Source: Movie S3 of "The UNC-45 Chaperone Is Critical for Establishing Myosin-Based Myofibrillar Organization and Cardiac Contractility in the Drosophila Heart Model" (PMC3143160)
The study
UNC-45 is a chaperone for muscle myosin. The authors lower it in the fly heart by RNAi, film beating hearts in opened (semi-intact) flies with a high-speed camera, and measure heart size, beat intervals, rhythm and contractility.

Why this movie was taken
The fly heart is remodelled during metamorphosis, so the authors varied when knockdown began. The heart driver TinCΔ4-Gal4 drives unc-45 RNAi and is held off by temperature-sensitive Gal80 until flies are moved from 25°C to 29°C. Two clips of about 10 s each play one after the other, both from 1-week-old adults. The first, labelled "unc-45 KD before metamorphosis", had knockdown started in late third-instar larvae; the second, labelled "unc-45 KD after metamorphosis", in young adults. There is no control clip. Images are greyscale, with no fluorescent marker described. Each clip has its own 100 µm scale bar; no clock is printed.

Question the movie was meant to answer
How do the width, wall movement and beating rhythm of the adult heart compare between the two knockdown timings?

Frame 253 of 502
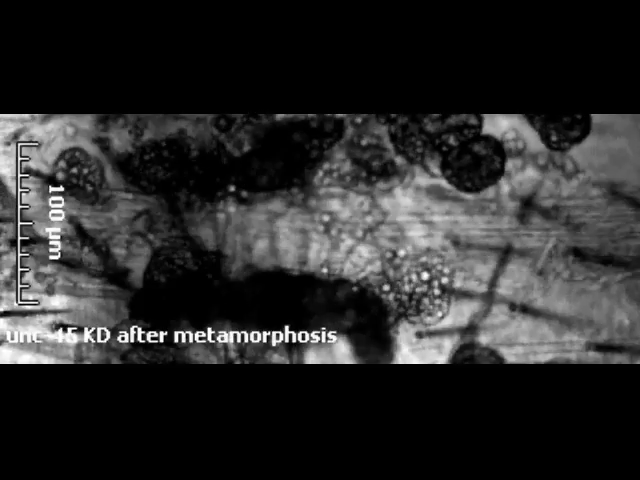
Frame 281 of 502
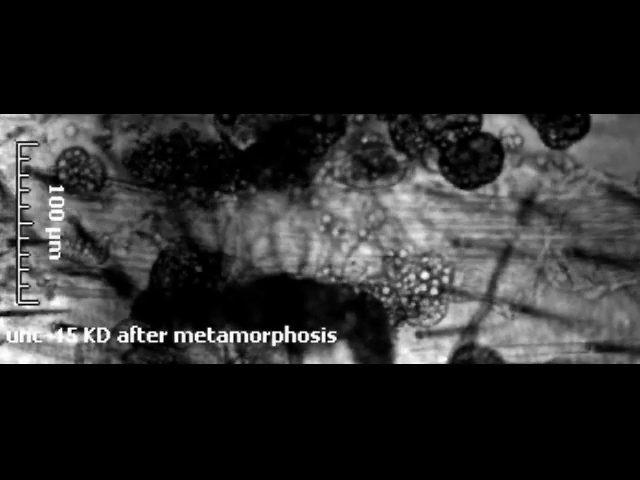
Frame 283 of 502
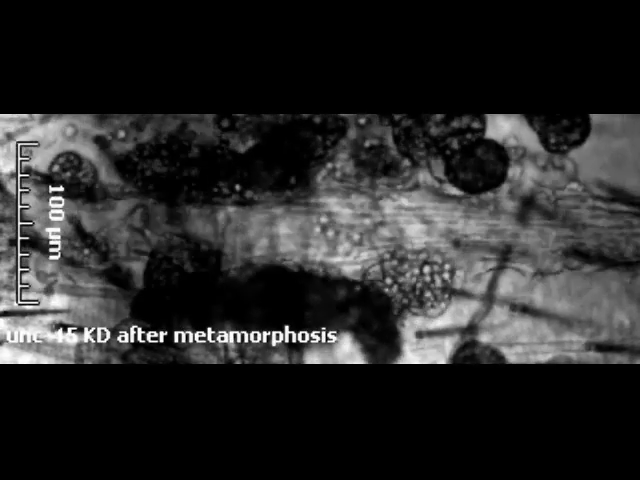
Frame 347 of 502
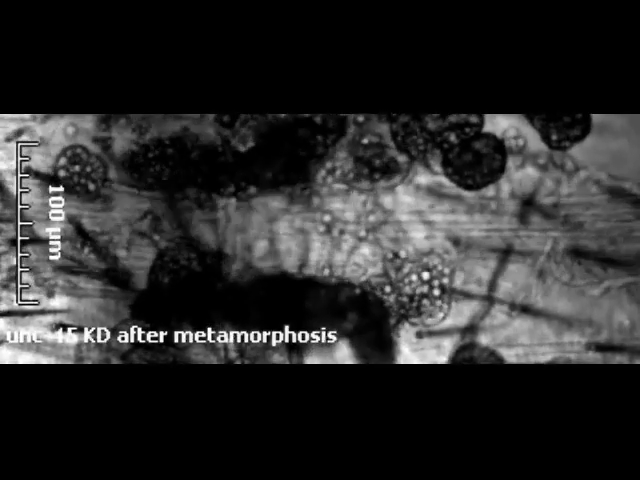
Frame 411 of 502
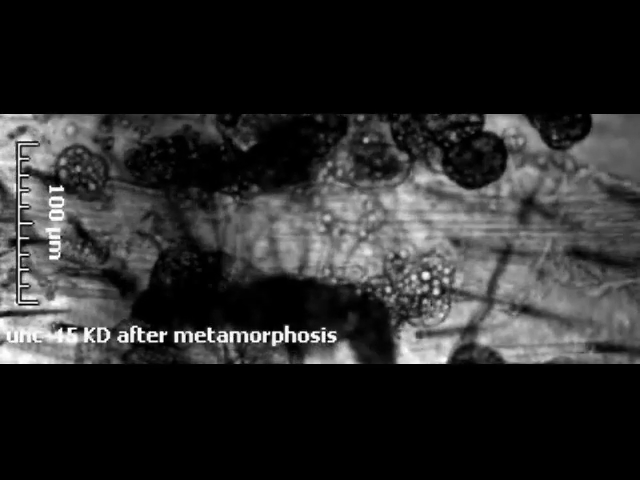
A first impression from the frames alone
Burst of partly fused contractions in an otherwise slow heart. The heart rested about 1.4 s, made three contractions that the wall could not fully reopen between, then a fourth, and returned to single beats (seen). No squeeze went deeper than a single beat. Losing a myosin chaperone does not obviously predict repeated excitation. Inference: the pacemaker may fire repeatedly, the wall may be re-excited by a prolonged action potential or a spontaneous calcium release, or stretch and altered calcium buffering in a remodelled wall may feed back on excitability. Dissection stress or ordinary variation between flies is also possible.

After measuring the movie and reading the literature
Heartbeat burst may start from opposite end
In one ten-second clip of one fly heart short of a myosin helper protein from adulthood, three of the four beats in a rapid, partly fused run closed first at the opposite side of the filmed segment to the single beats that followed, which may be a short heartbeat reversal; its cause is untested.

The cause of this burst cannot be tested here. There is one adult-onset knockdown heart, ten seconds, one burst, no matched 29°C control clip, no voltage or calcium record, and no established anterior end.

The burst itself is real. Wall tracking shows a contraction 1.40 s after the previous one, three more after 0.32, 0.16 and 0.36 s, then single beats 0.77-1.44 s apart. Fusion is uneven: the wall reopened about 80% before the second beat, 25-30% before the third and almost fully before the fourth. No squeeze was deeper than a single beat. There is no splice or repeated frame in the burst.

What the first reader did not report is the order of closing. The right side of the field closes first in 3 of 4 burst beats; the left side closes first in 5 of 5 later single beats by optical flow and 4 of 5 by template tracking. Raw pixel differences agree for the two burst beats tested and all five later singles. Two control hearts stay left-first in 14 of 15 and 11 of 11 beats.

Several measurements weaken this. Lags are below one frame. Beat 330 has no readable direction. Beat 325 begins during relaxation, and one flow run gives it almost no slope. Beat 460 is ambiguous. Beat 282, a single, also closes right-first after an early leftward pull. Axial pull flips in 4 of 11 beats of one control without a change in closing order, and the coarsely sampled rescue heart has mixed slopes.

I read the burst, at about 50%, as a short takeover by a pacemaker at the other end, as adult fly hearts are known to alternate direction. Fusion then needs no change in excitability, since beats 0.16-0.36 s apart leave too little time to relax. Triggered action potentials, which give fused bursts in KCNQ and sei mutant hearts, remain plausible, especially for the third beat. A right-sided ectopic focus would look the same. Stretch feedback has little support: this group is not dilated and shortens normally.

The source paper reports raised arrhythmia with adult-onset knockdown (Fig 6F) and plots larger fused bursts for constitutive knockdown (Fig 1B), also visible in Movies S1 and S4. I found nothing in it on beat direction. What is left as new is one burst's closing order. Filming whole hearts at full rate for minutes, with calcium imaging, in knockdown and matched controls would decide; equal reversals in controls would make this ordinary.

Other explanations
1. Triggered action potentials or early afterdepolarisations in the wall (as in KCNQ and sei mutants), about 25%. For: AP peaks match heart-wall movements 1:1 there; beat 3, 0.16 s after beat 2 and without direction, fits. Against: beat 1, after a full rest, is already right-first.
2. Ectopic focus from myosin loss, stretch or calcium buffering, about 15%. For: arrhythmicity is slightly raised in this group (Fig 6F); a right-sided focus would give the same closing order. Against: group diameter and shortening are NS, so stretch is not evident; calcium untested.
3. Body-wall or alary muscle pull, about 5%. Against: both walls move inward to the full depth of single beats.
4. Imaging artefact (drift, splice, dropped frames), about 3%. Against: no splice or repeated frame in the burst and opposite walls move oppositely. Sub-frame order could still be affected by resampling of the original film.
Residual nerve input or dissection stress could be the trigger in the main explanation or rival 2; untested.

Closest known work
Nearest opened: PMC3143160 (source): fused bursts in constitutive KD, Fig 1B, and raised arrhythmia in adult-onset KD, Fig 6F. Left as new: the closing order within one adult-onset burst.
PMC5459509 (opened by passages): KCNQ and sei mutant fly hearts; AP bursts match fused contractions. Same mechanical pattern; different gene; the passages read give no direction.
PMC12965717 (opened by passages): adult fly hearts alternate retrograde and anterograde beats, citing Dulcis and Levine 2005. Same proposed phenomenon; not myosin related.
PMC11925464 (opened by passages): periodic retrograde flow in adult Drosophila, and cites beat reversal in semi-intact blowfly hearts. Reversal is therefore known.
PMC6725498 (Dulcis and Levine 2005): not in the open collection. PMC2944847 (mosquito reversal): search result only.

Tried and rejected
Full-resolution flow runs gave no output and were replaced by saved or downsampled flow. Axial pull was rejected as independent proof because its sign varies in S4 control without a change in closing order (4 of 11 beats). S4 rescue slopes are mixed at every-second-frame sampling and cannot settle whether reversals are ordinary. A permutation value of 0.008 is not used: beats in one episode are not independent and adding beat 282 to the burst was post hoc. Conduction speed is not quoted because lags are under one frame. Beat 330 is left unread.

